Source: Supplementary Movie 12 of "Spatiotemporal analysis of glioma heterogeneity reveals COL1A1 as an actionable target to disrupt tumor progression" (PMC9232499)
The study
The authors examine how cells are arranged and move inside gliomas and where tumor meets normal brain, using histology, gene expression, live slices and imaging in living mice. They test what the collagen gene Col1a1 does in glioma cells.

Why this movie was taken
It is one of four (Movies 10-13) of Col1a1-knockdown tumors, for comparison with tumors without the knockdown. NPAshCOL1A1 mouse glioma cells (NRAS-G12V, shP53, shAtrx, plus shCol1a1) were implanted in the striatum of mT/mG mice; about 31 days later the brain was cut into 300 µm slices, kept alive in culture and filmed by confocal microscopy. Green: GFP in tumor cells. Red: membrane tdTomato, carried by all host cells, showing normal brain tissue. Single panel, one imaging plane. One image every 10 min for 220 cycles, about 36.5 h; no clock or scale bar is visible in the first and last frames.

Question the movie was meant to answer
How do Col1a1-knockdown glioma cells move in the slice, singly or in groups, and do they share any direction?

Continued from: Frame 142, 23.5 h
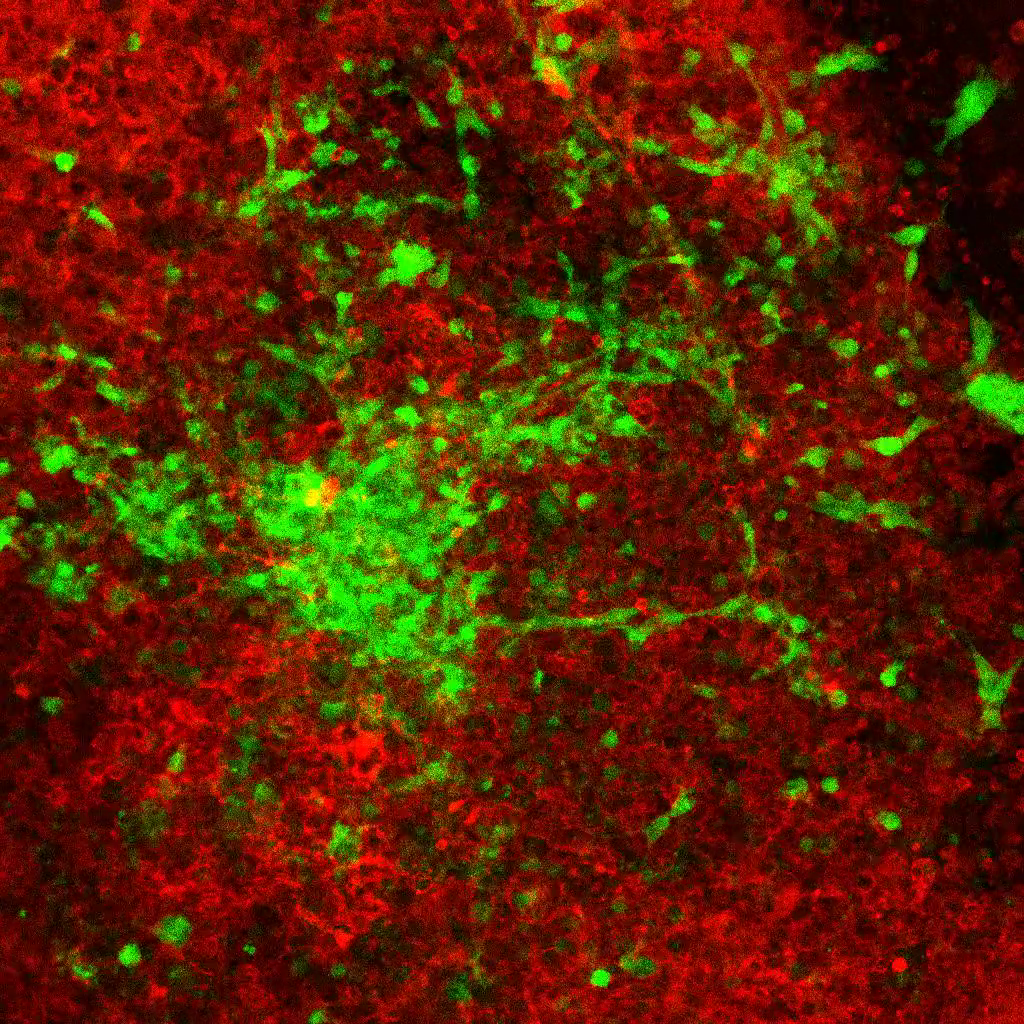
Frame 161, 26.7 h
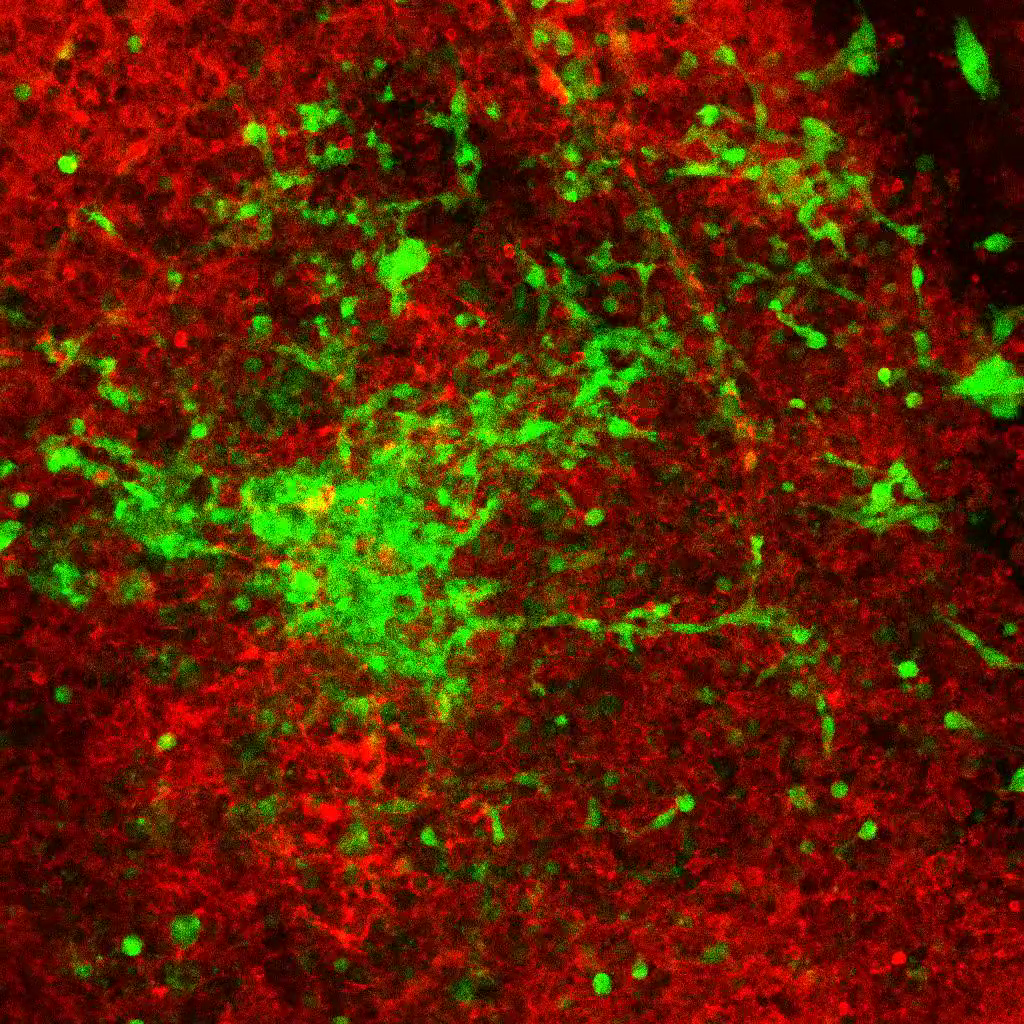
Tumor cells line a host structure. The straight tdTomato-positive line, probably a vessel or fibre bundle, can be followed farther by 25.0 h, with GFP-positive cells strung along it. Part of this may be a shift in the focal plane, so I cannot say the cells newly arrived, but their file fits the perivascular routes known in glioma (PMC5602046). The chain from the core also lasts, now over 4 h.

At the margin, the club-shaped cell at last moves: it puts out a second process at 24.0 h, rounds, travels to the neighbouring strand and joins it by 25.7 h in an open knot. The two edge cells left together stay two, one forked and one spindle-shaped; a process from the spindle runs to a third cell and on to the compact mass, which again points toward the tissue, and the upper cluster relinks to the forked cell by 26.7 h. The margin thus becomes one end-to-end file. The free cell loses its tail, rounds at 25.2 h and restarts roughly parallel to the tissue edge. From about 24.8 h another tumor cell enters from beyond the field and heads inward. The core holds, so shared direction remains local.

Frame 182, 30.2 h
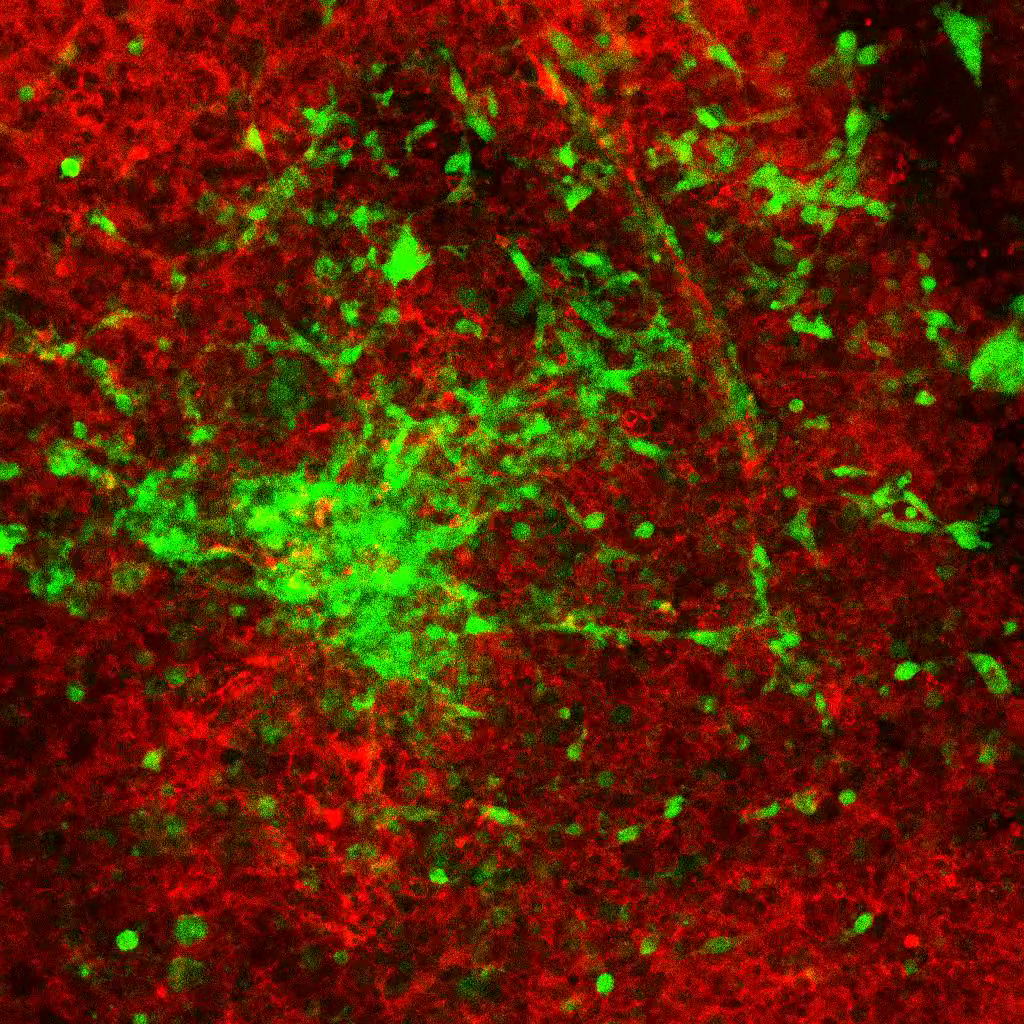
Tumor cells keep their hold on two straight routes while contacts at the margin turn over. Along the tdTomato-positive line, GFP-positive cells now flank both sides for most of its length, so the structure is probably a vessel lined by tumor cells, although a slight focal shift could also reveal more of its width. The chain from the core has lasted about 8 h. It thins near the core and a bulky cell body appears toward its branched end by 30.2 h, perhaps through outward movement.

At the margin, the cell that entered from beyond the field rounds in the sparse area, keeps moving inward and joins the edge file by about 29.7 h, so tumor cells cross this margin in both directions. That file loses its link to the upper cluster and breaks into beads. In the open knot, one cell rounds and separates by 28.3 h, reconnects by 29.0 h, then points outward while the knot stretches into loops.

The compact mass withdraws its tissue-facing point and rounds up, and the core holds. Direction is shared only along apparent guides.

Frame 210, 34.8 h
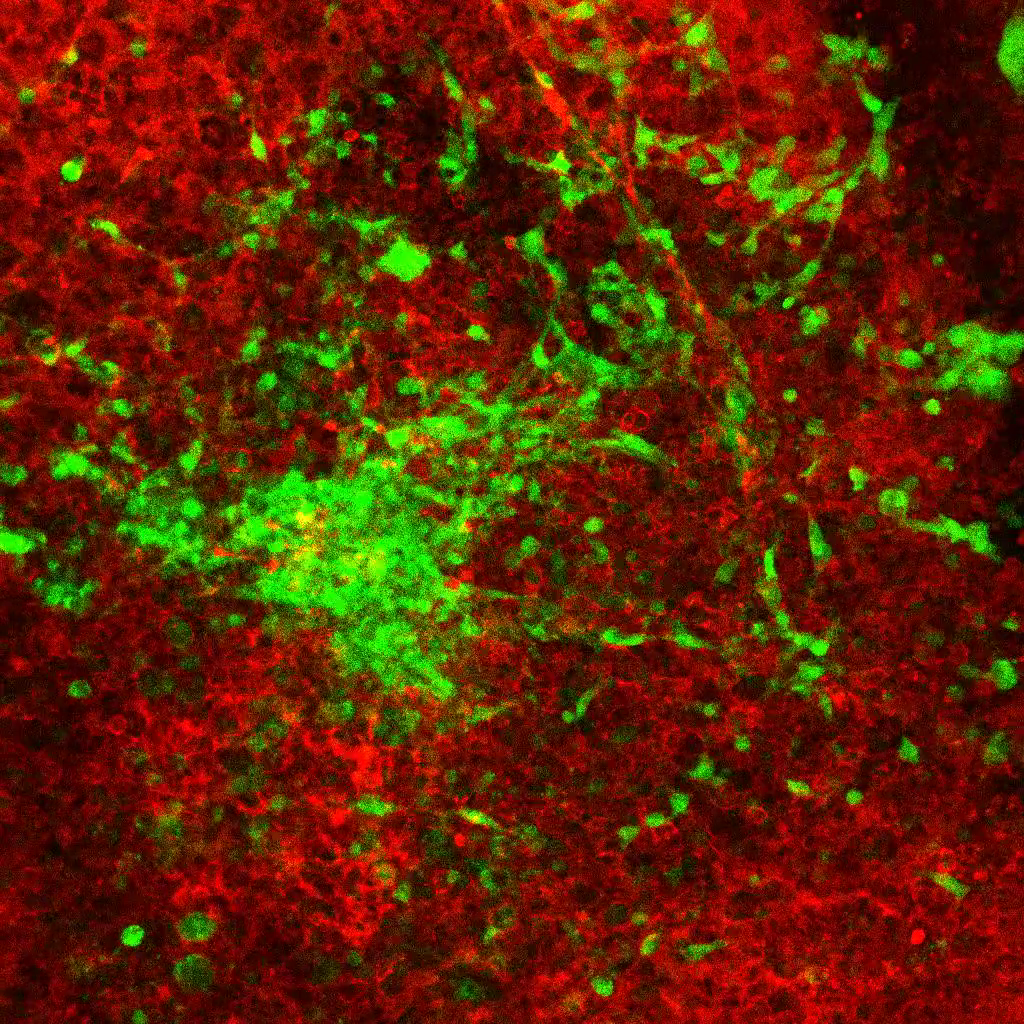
The infiltrating tumor cells gather into new local networks while one of the two lasting routes breaks. Between the core and the tdTomato-positive line, the scattered band condenses from about 31.5 h into open loops with taut, triangular junctions, and spindle cells nearer the core draw into parallel alignment; protrusions probably linked neighbours, and contraction tightened the links. The chain from the core thins between its cells from about 32.2 h and by 33.2 h is mostly separate rounded bodies that have lost contact with the branched end; a fine thread rejoins two of them by 34.3 h. Along the host line GFP-positive cells bunch into clumps without any overall loss.

At the margin, the open knot closes into one strand, and the upper cluster stretches into an arc with a thin tail along the border. The free cell pauses until 32.5 h, then moves outward. Cells of the edge file meet the compact mass, which loosens into lobes spreading back toward the tissue. Host tdTomato signal also spreads into the sparse area, whose darkest share falls from about 38% to 26%, through host cells moving in, tissue spreading or a focal shift. The core holds, and directions remain local.

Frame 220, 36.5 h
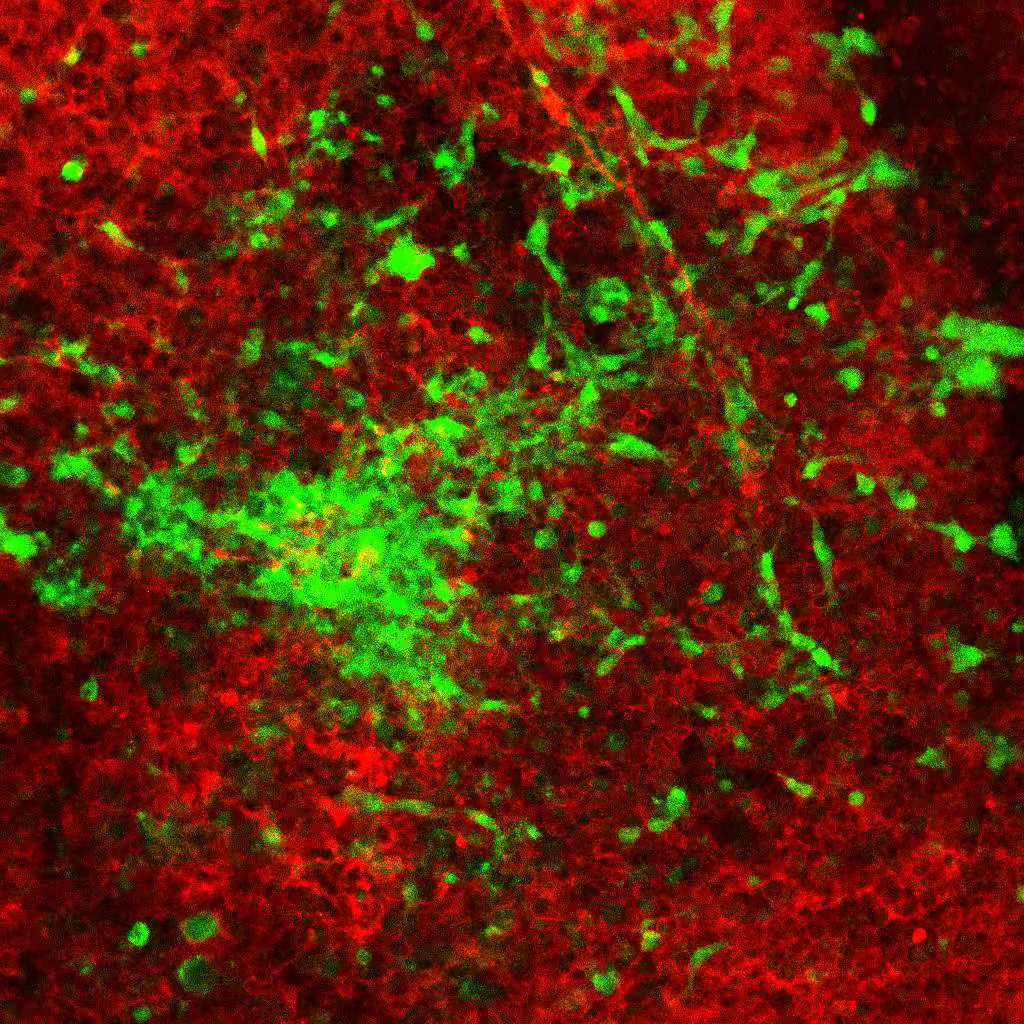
The infiltrating tumor cells end the movie still exchanging contacts while single cells keep migrating. The remains of the chain from the core gain a new member: a spindle that has been approaching from one side docks onto one of the separated bodies by about 36.2 h, giving a forked outline. The chain had been continuous for some 10 h, yet no tdTomato-positive line shows where it ran, so the case for a host guide there is weak; cell contacts may have held it, although part could have left the focal plane. Cells along the visible host line stay.

Beside the core, the open loop tightens into a small ring, while the parallel spindles become a disordered mesh. The upper cluster loses its link along the border by 36.5 h and pushes into the sparse area; the lower edge strand splits into separate cells, and the free cell leaves view by about 36 h. Deep in host tissue, a lone spindle moves on, rounds and reaches the edge of the field.

The core holds throughout. Over 36.5 h these cells moved singly and in short-lived groups, with alignment only local; crediting this to Col1a1 loss needs matched controls.

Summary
NPAshCOL1A1 tumor cells infiltrate living host brain from a dense core that holds its place throughout. Outside it, cells cycle between protruding, linking to neighbours, contracting and letting go; the mechanics are inferred from shape, since no adhesion or cytoskeletal protein is labelled. The mass in the sparse area had compacted by 9.7 h, but extended and withdrew processes and loosened into lobes by 34.8 h. A two-lobed body at the upper edge broke its tether by 11.5 h, relinked by 15.0 h, and detached again by about 22.7 h. Cells also came in from beyond the field at 6.2 and 24.8 h and joined cells at the margin, so traffic there runs both ways. Beside the core, strings merged into a lobe by 18.5 h, loosened by 23.5 h and formed loops from about 31.5 h. A chain reached the core by 22.3 h and broke into separate bodies by about 33 h. A straight tdTomato-positive structure, probably a vessel or fibre bundle, showed from about 11 h, was clear by 17.7 h and was lined by GFP-positive cells by 26.7 h. The two rounded cells at 5.7 h had met earlier, so no division was established.

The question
The movie answers it for this slice. Knockdown cells move singly and in small groups that keep forming and breaking: the upper-edge cell is tethered at 9.7 and 20.0 h and free at 26.7 h, and the core's chain, present at 26.7 h, is in pieces at 34.8 h. There is no tissue-wide shared direction: half-hour displacements of GFP-positive patches, corrected for tissue drift, average to a directional order of about 0.04 (0 none, 1 all alike; an imposed common shift scores 0.9). Neighbouring patches do tend to move alike while distant ones do not, and margin cells have at most a weak outward bias (0.17). These are patches, not tracked cells, and one plane hides vertical movement. Another knockdown slice also scores 0.04. A border slice without the knockdown scores 0.21 after local host movement is removed, but that slice was itself shifting and another scarcely moved, so an effect of Col1a1 remains unproven here.

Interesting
1. GFP-positive cells line the straight tdTomato-positive structure (26.7, 36.5 h), and tumor cells without the knockdown also line a straight host structure in the same study. Host guidance may persist despite Col1a1 knockdown. Confidence is moderate for the association and low for travel along it, since focus may have shifted. Test: label vessels and axons, take z-stacks and track cells.

2. A margin cell reconnected to the strand it had left, and the core's chain stayed continuous for some 10 h without a visible host guide. Cell contacts or remaining matrix might hold such chains. I am confident about the cycling seen in this plane, not its cause. Test: label cadherins and collagen, cut tethers by laser, inhibit myosin.

3. A bright GFP-positive body beyond the core barely moves for 36.5 h while neighbours rearrange, yet its area in the plane grows about threefold, and it puts out extensions at 20.0 and 26.7 h. It could be an anchored cell that spreads, a tight cluster that gains cells, or a body coming into focus. Persistence is clear; identity is not. Test: nuclear label, z-stacks, viability dye and staining for proliferation and cell state.

